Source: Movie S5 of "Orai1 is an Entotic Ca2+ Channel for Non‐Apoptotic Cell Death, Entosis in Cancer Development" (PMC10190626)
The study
The authors detach MCF7 human breast cancer cells, keep them in suspension, and film entosis, in which one living cell is engulfed by another. They test whether calcium and the plasma-membrane calcium channel Orai1 play a part.

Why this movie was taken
It shows MCF7 cells with Orai1 knocked out by CRISPR-Cas9; a companion movie shows wild-type cells. Cells express mCherry-GCaMP6s-CAAX, a calcium indicator targeted to the plasma membrane: GCaMP6s (green) brightens when calcium rises, while mCherry (red) does not respond to calcium and serves as the reference. Single merged confocal view of cells in 0.3% low-melting agarose. Frames about 30 s apart; the printed clock runs from 0 to 2 h 59 min 30 s. Scale bar 20 µm. Two yellow arrowheads are drawn on the frames; the movie caption does not say what they mark. Identified from the file's caption; the scale and timing also fit the wild-type companion movie.

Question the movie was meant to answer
In cells lacking Orai1, does calcium near the plasma membrane change over time, and if so where, when and how often?

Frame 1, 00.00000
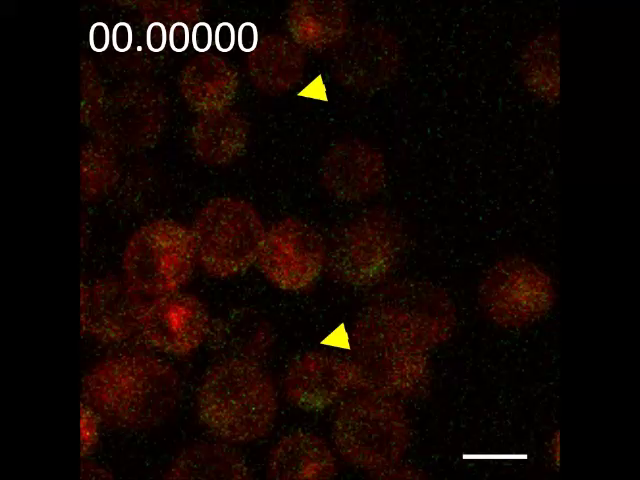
These Orai1-knockout MCF7 cells, cut off from a substrate, have rounded up and rest against one another in loose chains and clusters, the arrangement from which entosis can start. In entosis, as known from other work, detached epithelial cells adhere through E-cadherin, and RhoA-ROCK-driven actomyosin contraction in one cell helps it push into a softer neighbour, which encloses it in a vacuole. Orai1 normally admits calcium across the plasma membrane, classically when STIM proteins sense depleted ER stores. Calcium entering there could act on myosin through calmodulin and myosin light-chain kinase. Removing Orai1 tests how much near-membrane calcium signalling remains; release from stores and other channels could still supply some.

At this first time point, calcium appears low in most cells: the mCherry reference dominates and GCaMP6s is faint, slightly stronger along the edge of a few cells, which one frame cannot distinguish from uneven reporter or a small local rise. mCherry is also concentrated in patches inside several cells, probably reporter held in Golgi or endosomal membranes, so the signal is not purely from the cell surface. Many cells, roughly 20 µm across, touch, but no engulfed cell can be identified with confidence.

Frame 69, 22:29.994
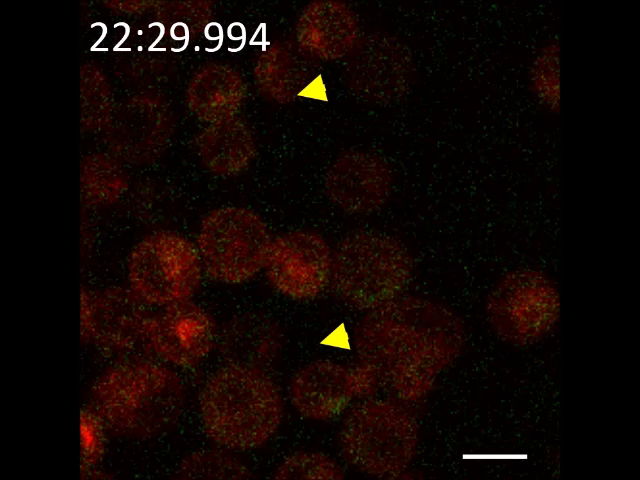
Calcium rises briefly in at least one Orai1-knockout cell within the first 22 minutes, so loss of the channel has not silenced the cells. At 8:00 the dim cell that the lower arrowhead points toward, lying in the central gap, brightens in GCaMP6s to over twice its resting signal with no mCherry change. It is dark at 7:30 and 8:30, so the rise lasts under a minute. At 17:00 a second dim cell, beside the stacked pair, brightens weakly for one sample. Most neighbours stay quiet, which fits cell-intrinsic release from stores or non-Orai1 entry more than a shared stimulus.

A slower feature is local. The cell at the end of the central chain and the small cell below the lower arrowhead keep a GCaMP6s-rich edge throughout, and in the small cell it shifts partway round the rim. Because GCaMP6s normally dims within seconds of calcium falling, such a patch needs sustained local supply; uneven reporter could also explain it.

Contacts hold while the cells drift together, with no clear invasion, and the mCherry-rich internal patches persist.

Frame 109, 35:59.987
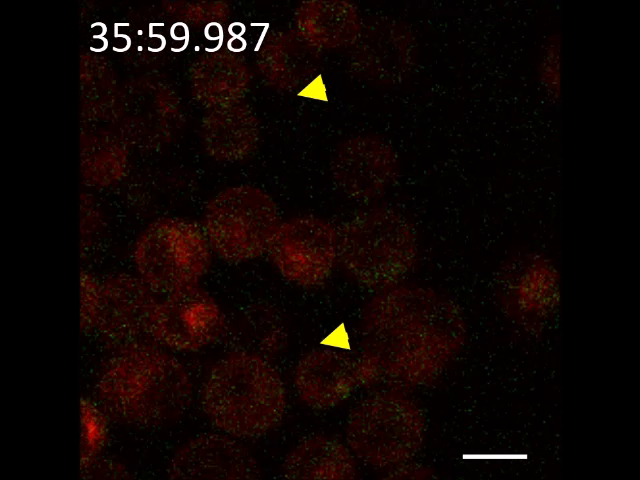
Calcium rises strongly twice in one Orai1-knockout cell, which is the main event of this interval. The dim cell beside the stacked pair, on the side away from the upper arrowhead, brightens across its whole profile at 32:30 and again at 35:30, to several times its resting GCaMP6s signal with little mCherry change. It is dark in the half-minute samples before and after each, so each rise lasts under a minute. The neighbours stay dim, so nothing spreads across a contact. Repeated, single-cell rises fit store release, probably through IP3 receptors, or non-Orai1 entry. A membrane-bound reporter would fill the profile if the section grazes the cap of an out-of-focus cell, so the site of origin cannot be placed.

Both reporters dim across the field by 36:00, so a focus shift or bleaching explains that better than falling calcium. The small cell below the lower arrowhead keeps its GCaMP6s-rich patch on the side facing its neighbours, and the chain-end cell keeps a weaker edge.

The large lobed body beside the small cell rounds as its lower lobe merges into one outline, through compaction, bleb retraction or a changed section.

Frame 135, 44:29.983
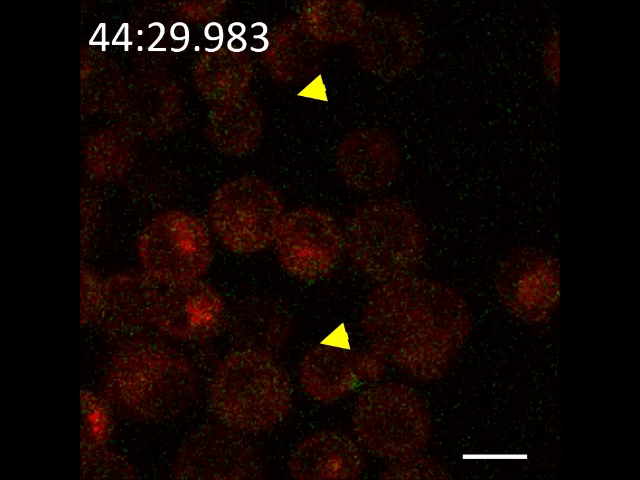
Two Orai1-knockout cells fire in the same half-minute sample. At 44:00 the dim cell beside the stacked pair brightens strongly in GCaMP6s, and the dim cell in the central gap, which the lower arrowhead points toward, brightens more weakly. Both are quiet at 43:30 and 44:30. They lie almost 80 µm apart with quiet cells between, so no wave links them; a shared trigger is possible, but chance coincidence cannot be excluded. Each cell also shows a fainter rise shortly before, at 38:00 and 42:00 respectively. Repetition without Orai1 points to store release or other channels.

mCherry and GCaMP6s fade together across the field around 39-40 minutes, then recover. Because bleached reporter would not come back so evenly, a focus shift explains that dimming better than bleaching.

The small cell below the lower arrowhead keeps its GCaMP6s-rich patch through the dimming, and by 44:30 it is a compact spot where the cell meets a small neighbouring body. Sustained local calcium or reporter-rich membrane would both fit. The chain-end cell's edge fades to a faint remnant. Contacts hold, and no cell visibly invades another.

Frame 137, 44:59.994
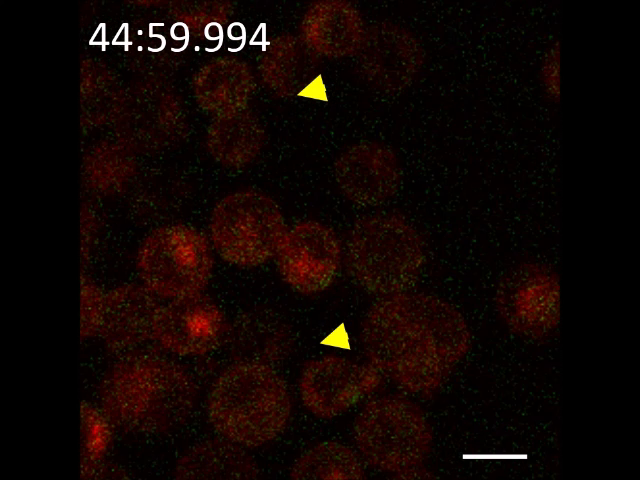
Near-membrane calcium stays low in these Orai1-knockout cells over this half minute: the two cells that fired at 44:00 remain at rest, no other cell brightens as a whole, and nothing spreads across a contact. The GCaMP6s-rich spot where the small cell below the lower arrowhead meets its little neighbour weakens and stretches along the contact. A small local calcium rise that is subsiding would do this, but so would membrane shifting in the optical section. The second reading has support, because the whole field moves together by about 4 µm and several cells, including the small one, now show a clearer dark interior, probably the nucleus, inside a reporter-rich rim.

A chain cell with an mCherry-rich patch, next to the dimmer chain-end cell followed earlier, shows a faint GCaMP6s-rich outer edge. It is a different cell, so it says nothing about whether the chain-end cell's own fading edge was lost to focus or to falling calcium. The cells keep their neighbours as they are carried along, so the shared movement is not migration, and no invasion is visible.

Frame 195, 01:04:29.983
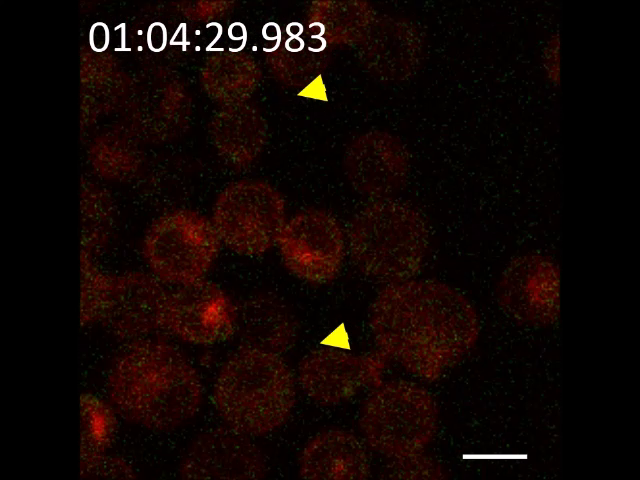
The same two Orai1-knockout cells keep firing, out of step with each other. The dim cell in the central gap brightens in GCaMP6s at 46:30, then more weakly at 55:00 and 1:01:30. The cell beside the stacked pair, on the side away from the upper arrowhead, brightens at 48:30. Each rise occupies one half-minute sample, with rest on either side, so each lasts under a minute. mCherry does not rise with it and the neighbours stay level, which rules out a focus shift. The 48:30 glow is strongest on the side facing the stacked pair, but the cell is probably partly out of focus, so a membrane origin cannot be shown. Independent timing fits cell-intrinsic store release or non-Orai1 entry, and shows that losing Orai1 does not abolish signalling.

Below the lower arrowhead, the small cell keeps a GCaMP6s-rich spot at its contact, weakening as its outline flattens and dims, perhaps by leaving focus. Contacts persist across the cluster, without clear invasion.

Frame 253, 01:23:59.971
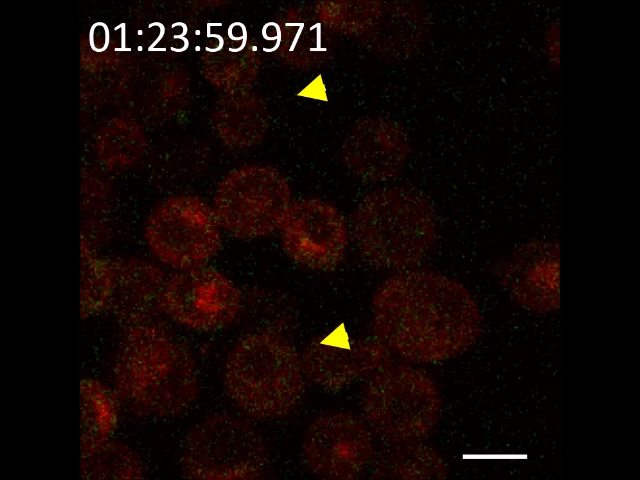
Both signalling Orai1-knockout cells fire again. The dim cell in the central gap, which the lower arrowhead points toward, brightens modestly in GCaMP6s at 1:06:00. The cell beside the stacked pair shows a faint rise at 1:05:30 and a clear one at 1:11:00, its first strong rise since 48:30. The clear rise is absent at 1:10:30 and 1:11:30, so it too lasts under a minute. mCherry hardly changes and other neighbours stay dim, which fits cell-intrinsic store release, probably IP3-receptor driven, or non-Orai1 entry. The gap of about 22 minutes is far longer than the 3 to 9 minutes between this cell's earlier strong rises, so the firing is irregular rather than rhythmic. The signal again fills a blurred profile, leaving its subcellular origin unclear.

The large lobed body becomes a smooth oval, consistent with continued compaction or a retracted bulge. By 1:24:00 the field has moved together by several micrometres and some outlines have changed, so the optical section may differ too. No cell visibly encloses another.

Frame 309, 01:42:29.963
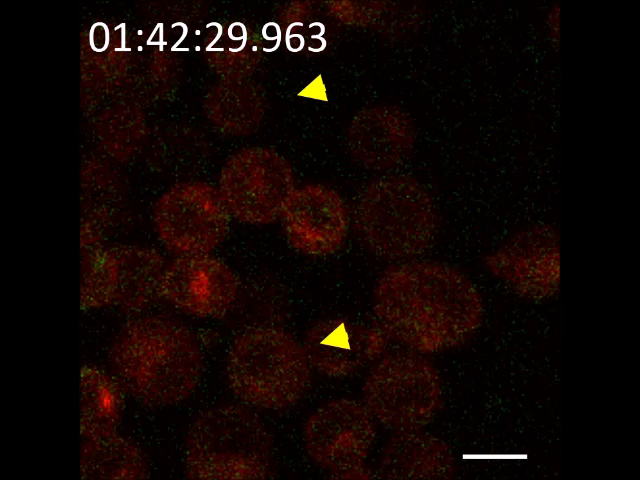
The Orai1-knockout cell beside the stacked pair fires twice in quick succession, at 1:29:30 and 1:31:30, and more weakly at 1:42:00. Its whole blurred profile brightens in GCaMP6s for a single half-minute sample each time, with little mCherry change, and it rests at 1:30:00 and 1:31:00 between. Two minutes separate these rises where the previous strong gap was over twenty, so the cell fires in irregular bursts and not to a clock. Stores that refill without Orai1, or entry through other channels, could support this; the movie does not tell them apart. Neighbours stay dim.

A small GCaMP6s-rich spot sits at this cell's margin from about 1:24, weakening after 1:36. It stays lit while the cell is quiet, so it is not simply the site where each rise begins; sustained local calcium, reporter-rich membrane or autofluorescent material all fit. A cell at the edge of the field carries a similar spot at several times, including 1:42:30.

The mCherry-rich patch in one chain cell elongates, probably as internal membranes rearrange or rotate. Contacts hold, without evident engulfment.

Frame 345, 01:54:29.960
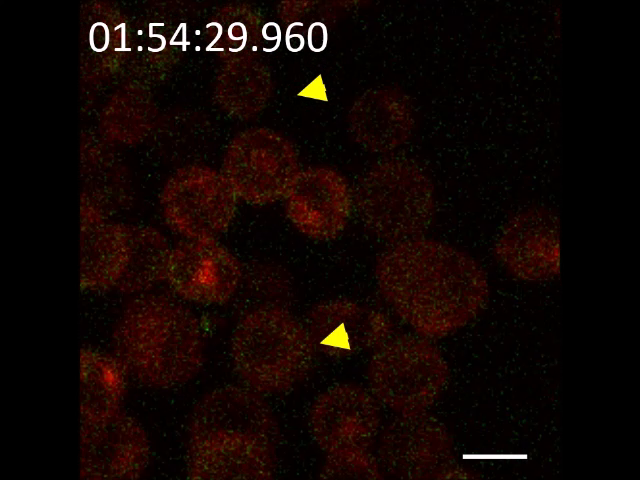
A third Orai1-knockout cell now signals. A cell cut by the field margin beyond the upper arrowhead brightens in GCaMP6s weakly at 1:48:30 and strongly at 1:51:30, each time for one half-minute sample. The cell beside the stacked pair follows with two modest rises, at 1:53:00 and 1:54:30, where it lies partly under the clock. The different timing again fits cell-intrinsic release or non-Orai1 entry in a few cells, while most of the field stays quiet.

A different kind of signal is a GCaMP6s-rich spot, a few micrometres across, in the gap below the chain cell with the mCherry-rich patch, against the edge of a large neighbour. It is barely detectable at first, distinct by 1:48:30 and still present at 1:54:30. With little mCherry and no cell outline of its own, it is probably an autofluorescent fragment or a shed, calcium-loaded bleb, more than a signalling event.

At the opposite edge of the field, a cell loses its pointed end and rounds up, perhaps by cortical actomyosin retracting a protrusion, or because the section shifted. The cells drift together, keeping their contacts, with no visible engulfment.

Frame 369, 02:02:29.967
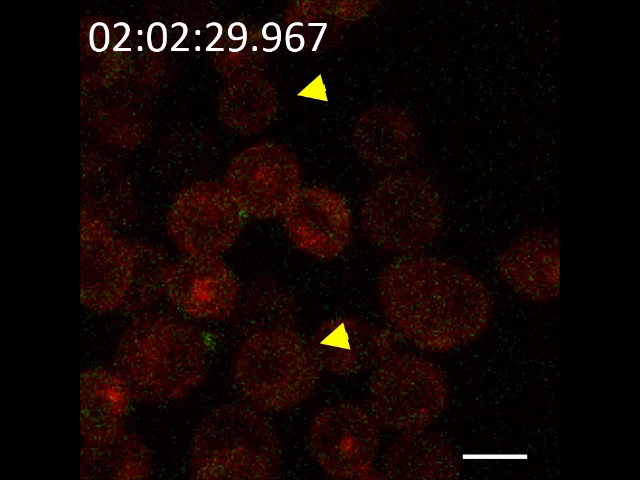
Calcium rises once more in the dim Orai1-knockout cell of the central gap, which the lower arrowhead points toward: at 1:59:00 its GCaMP6s signal about doubles for one half-minute sample without mCherry, some 53 minutes after its last rise. Nothing spreads to the larger cell it touches below. Elsewhere no cell brightens as a whole.

The clearest local signal is at a contact. Where two chain cells meet, at the corner facing the central gap, a faint GCaMP6s-rich streak becomes a compact spot at 2:02:30, with no matching mCherry rise. Sustained local calcium, supplied by stores or non-Orai1 channels, could do this at a junction where adhesion loads the cortex. Weak signal at the same corner in earlier samples also allows a stable patch of reporter-rich membrane seen more or less sharply as focus varies.

The GCaMP6s-rich spot below the chain persists, changing shape and strength, and travels with its neighbours as the field drifts. That persistence and shared movement favour lodged debris or a bleb over cell signalling. Contacts hold, with no visible engulfment.

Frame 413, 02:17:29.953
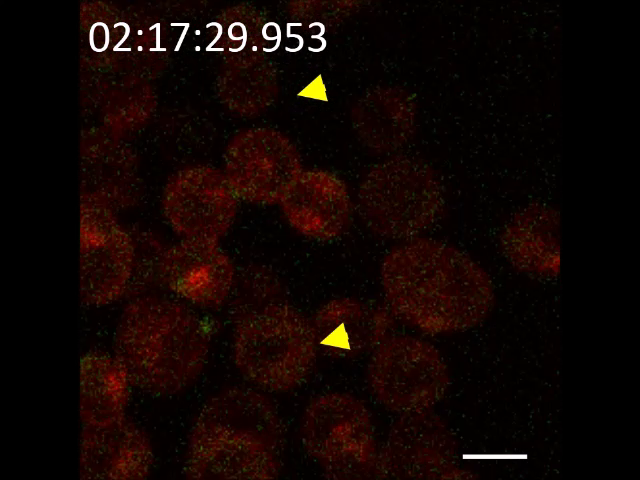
Near-membrane calcium stays low in these Orai1-knockout cells for 15 minutes: no cell brightens as a whole in any half-minute sample, although the cell beside the stacked pair lies partly under the clock and could be missed.

The GCaMP6s-rich spot between the two chain cells flickers in single samples but persists when neighbouring samples are combined, staying at the same corner throughout. A lasting local feature, such as reporter-rich membrane or sustained calcium at a loaded contact, fits better than repeated brief rises. The chain cell with the large mCherry-rich patch likewise keeps a faint GCaMP6s-rich outer edge while its internal patch changes shape, probably as membranes rearrange or the cell rotates. The spot below it persists in every sample, further favouring debris or a bleb.

The dim cell of the central gap, which fired repeatedly earlier, keeps a broad contact with the larger cell below it. Towards 2:17:30 the larger cell's dark interior, probably its nucleus, begins to flatten on the side facing that contact. Pressure from the upper cell could do this, as could rotation; no cell is enclosed yet.

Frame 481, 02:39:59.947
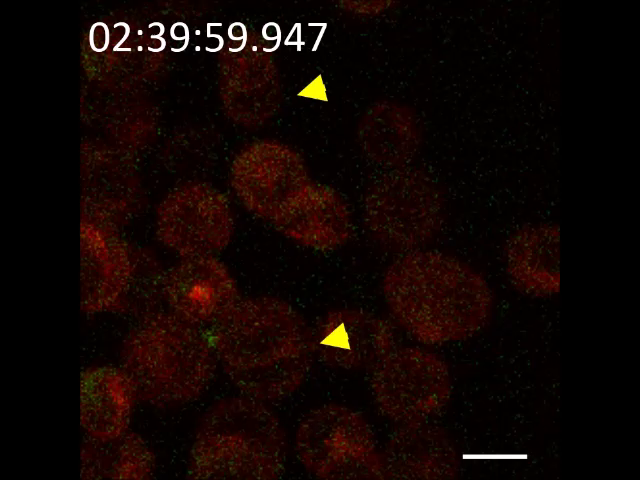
One Orai1-knockout cell appears to be entering another. The dim cell that fired repeatedly in the central gap tapers towards the larger cell below it from about 2:20, and by 2:32 both lie within one smooth, rounded outline, about 31 µm tall where the larger cell alone was 26 µm. A curved mCherry-rich boundary separates them and bows into the lower cell, whose dark interior, probably its nucleus, is pressed from a round shape into a crescent. In entosis, as known from other work, the contractile inner cell indents its softer host in this way. Overlap in depth could give a shared outline, but explains the taper and flattened nucleus less well; one section cannot show whether enclosure is complete. Neither cell shows a whole-cell calcium rise during entry.

Calcium does rise in the cell cut by the field margin beyond the upper arrowhead, at 2:27:00 and weakly at 2:35:30.

Two chain cells are parted by a narrow gap by 2:40, while the middle one presses against its other neighbour, which elongates. The lodged GCaMP6s-rich spot persists, and a field-edge cell shows a GCaMP6s-rich zone from about 2:28.

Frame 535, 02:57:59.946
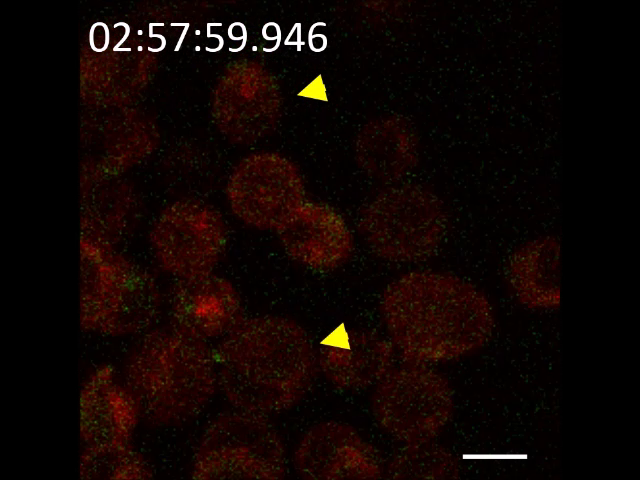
The apparent engulfment near the lower arrowhead deepens while near-membrane calcium stays low. The curved boundary between the inner cell, once the repeatedly firing dim cell, and its host moves about 5 µm further into the host between 2:40 and 2:58. The inner cell rounds within the shared outline and the host's dark interior, probably its nucleus, stays a crescent pushed to the far side. This is what continued entosis would look like, though one section cannot prove a sealed vacuole. No whole-cell rise accompanies it, and no other cell fully in view brightens as a whole.

The compact pair in the chain partly reverses: both cells become rounder and a narrower waist separates them by 2:58, as if cortical tension outweighs adhesion, although rotation would look similar. Above them, the cells of the stacked pair flatten against each other along one interface, without enclosure.

The chain cell with the mCherry-rich patch keeps a faint GCaMP6s-rich outer side, and a small patch appears at 2:57:30 in its field-edge neighbour. A local calcium rise is possible, but a changed section during the shared drift cannot be excluded.

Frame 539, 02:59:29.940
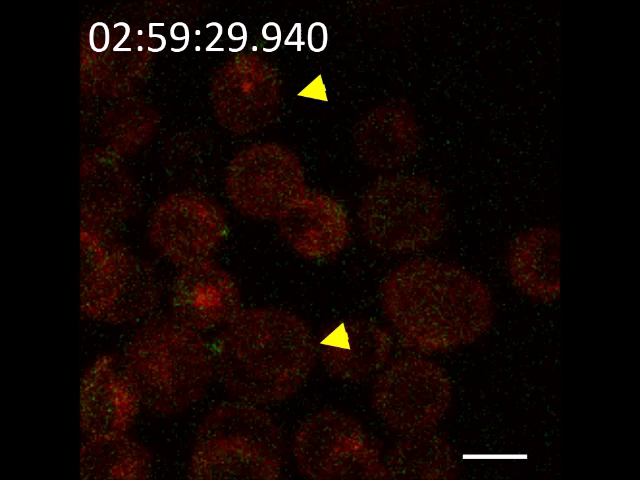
Near-membrane calcium stays low to the end of the recording. No Orai1-knockout cell brightens as a whole in these half-minute samples, although the rises seen earlier occupied only one such sample, so still shorter ones could escape.

The GCaMP6s-rich patch in the field-edge neighbour of the mCherry-patched chain cell persists at 2:58:30 but is gone by 2:59:00. A brief local calcium rise would fit, but it disappears as the field jolts by about 5 µm, so a changed section is equally possible. A small GCaMP6s-rich spot on the neighbouring chain cell, facing the central gap, fades and returns. It is probably the earlier junctional spot, carried with that cell; its presence on a now-free edge weakens the idea that contact loading drives it. The spot between the two large cells remains, as debris or a bleb would.

Near the lower arrowhead the inner cell still lies against the host's crescent-shaped interior within one outline, so the apparent engulfment holds. Over three hours, brief rises recurred irregularly in three cells: signalling survives Orai1 loss, although most cells stayed quiet.

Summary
Detached MCF7 cells round up and adhere. In entosis, as known from other work, E-cadherin adhesion and RhoA-ROCK actomyosin contraction drive one cell into another [PMC11059358]. Orai1 normally admits calcium, classically after store depletion, and that calcium could act on myosin. In these knockout cells most of the field stayed quiet, but three cells fired brief, irregular whole-cell rises, each confined to one half-minute sample. A dim cell beside the stacked pair fired strongly at 32:30, 35:30, 44:00, 48:30, 1:11:00, 1:29:30 and 1:31:30, with weaker rises between 17:00 and 1:54:30. A dim cell in the central gap, toward which the lower arrowhead points, fired at 8:00, 44:00, 46:30 and 1:06:00, and more weakly up to 1:59:00. A cell cut by the field margin fired mainly at 1:51:30 and 2:27:00. Weak GCaMP6s-rich spots lasted much longer: at the small cell below the lower arrowhead for over an hour, at a chain-cell corner from about 1:40, and between two large cells from about 1:45. These could be reporter-rich membrane, sustained local calcium or debris. From about 2:18 the central-gap cell apparently entered the cell below it, and remained within a shared outline to the end.

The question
Calcium does change without Orai1, in few cells, briefly and with no fixed rhythm. Seven strong rises in one cell came 2 to 22 minutes apart. mCherry did not follow, so focus does not explain them. They filled blurred profiles of cells partly out of focus, so a plasma-membrane origin cannot be shown. In the wild-type companion movie the same criterion finds more than ten times as many bright events (164 against 11), and still 137 against 11 when only rises that at least double the resting signal count. Most come from a few very active cells. The peaks are also up to three times higher, but the reporter there is about 1.5 times brighter. Orai1 loss therefore goes with rarer, smaller rises here, on one field each. Apparent engulfment in the knockout shows that frequent rises may not be essential, but one case says nothing about how often it occurs.

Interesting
1. The central-gap cell fired repeatedly, last at 1:59:00, then apparently entered its neighbour from about 2:18 without another detected rise. The host's probable nucleus flattened into a crescent and the boundary advanced roughly 10 µm in 35 minutes. I am fairly confident of the shape changes, less of complete enclosure. Test with z-stacks, two differently labelled populations, a nuclear label and ROCK inhibition.

2. Two cells almost 80 µm apart fired in the same sample at 44:00 while most cells between stayed quiet. This could be chance or a shared, diffusible trigger such as ATP. I am confident of the coincidence, not of its meaning. Test with faster imaging, apyrase, external calcium removal and IP3-receptor block.

3. A GCaMP6s-rich spot lodged between large cells lasted over 70 minutes and travelled with them. It could be a shed, calcium-loaded bleb or autofluorescent debris. Its persistence is well supported, its identity is not. Test with reporter-free cells, annexin V and a viability dye.

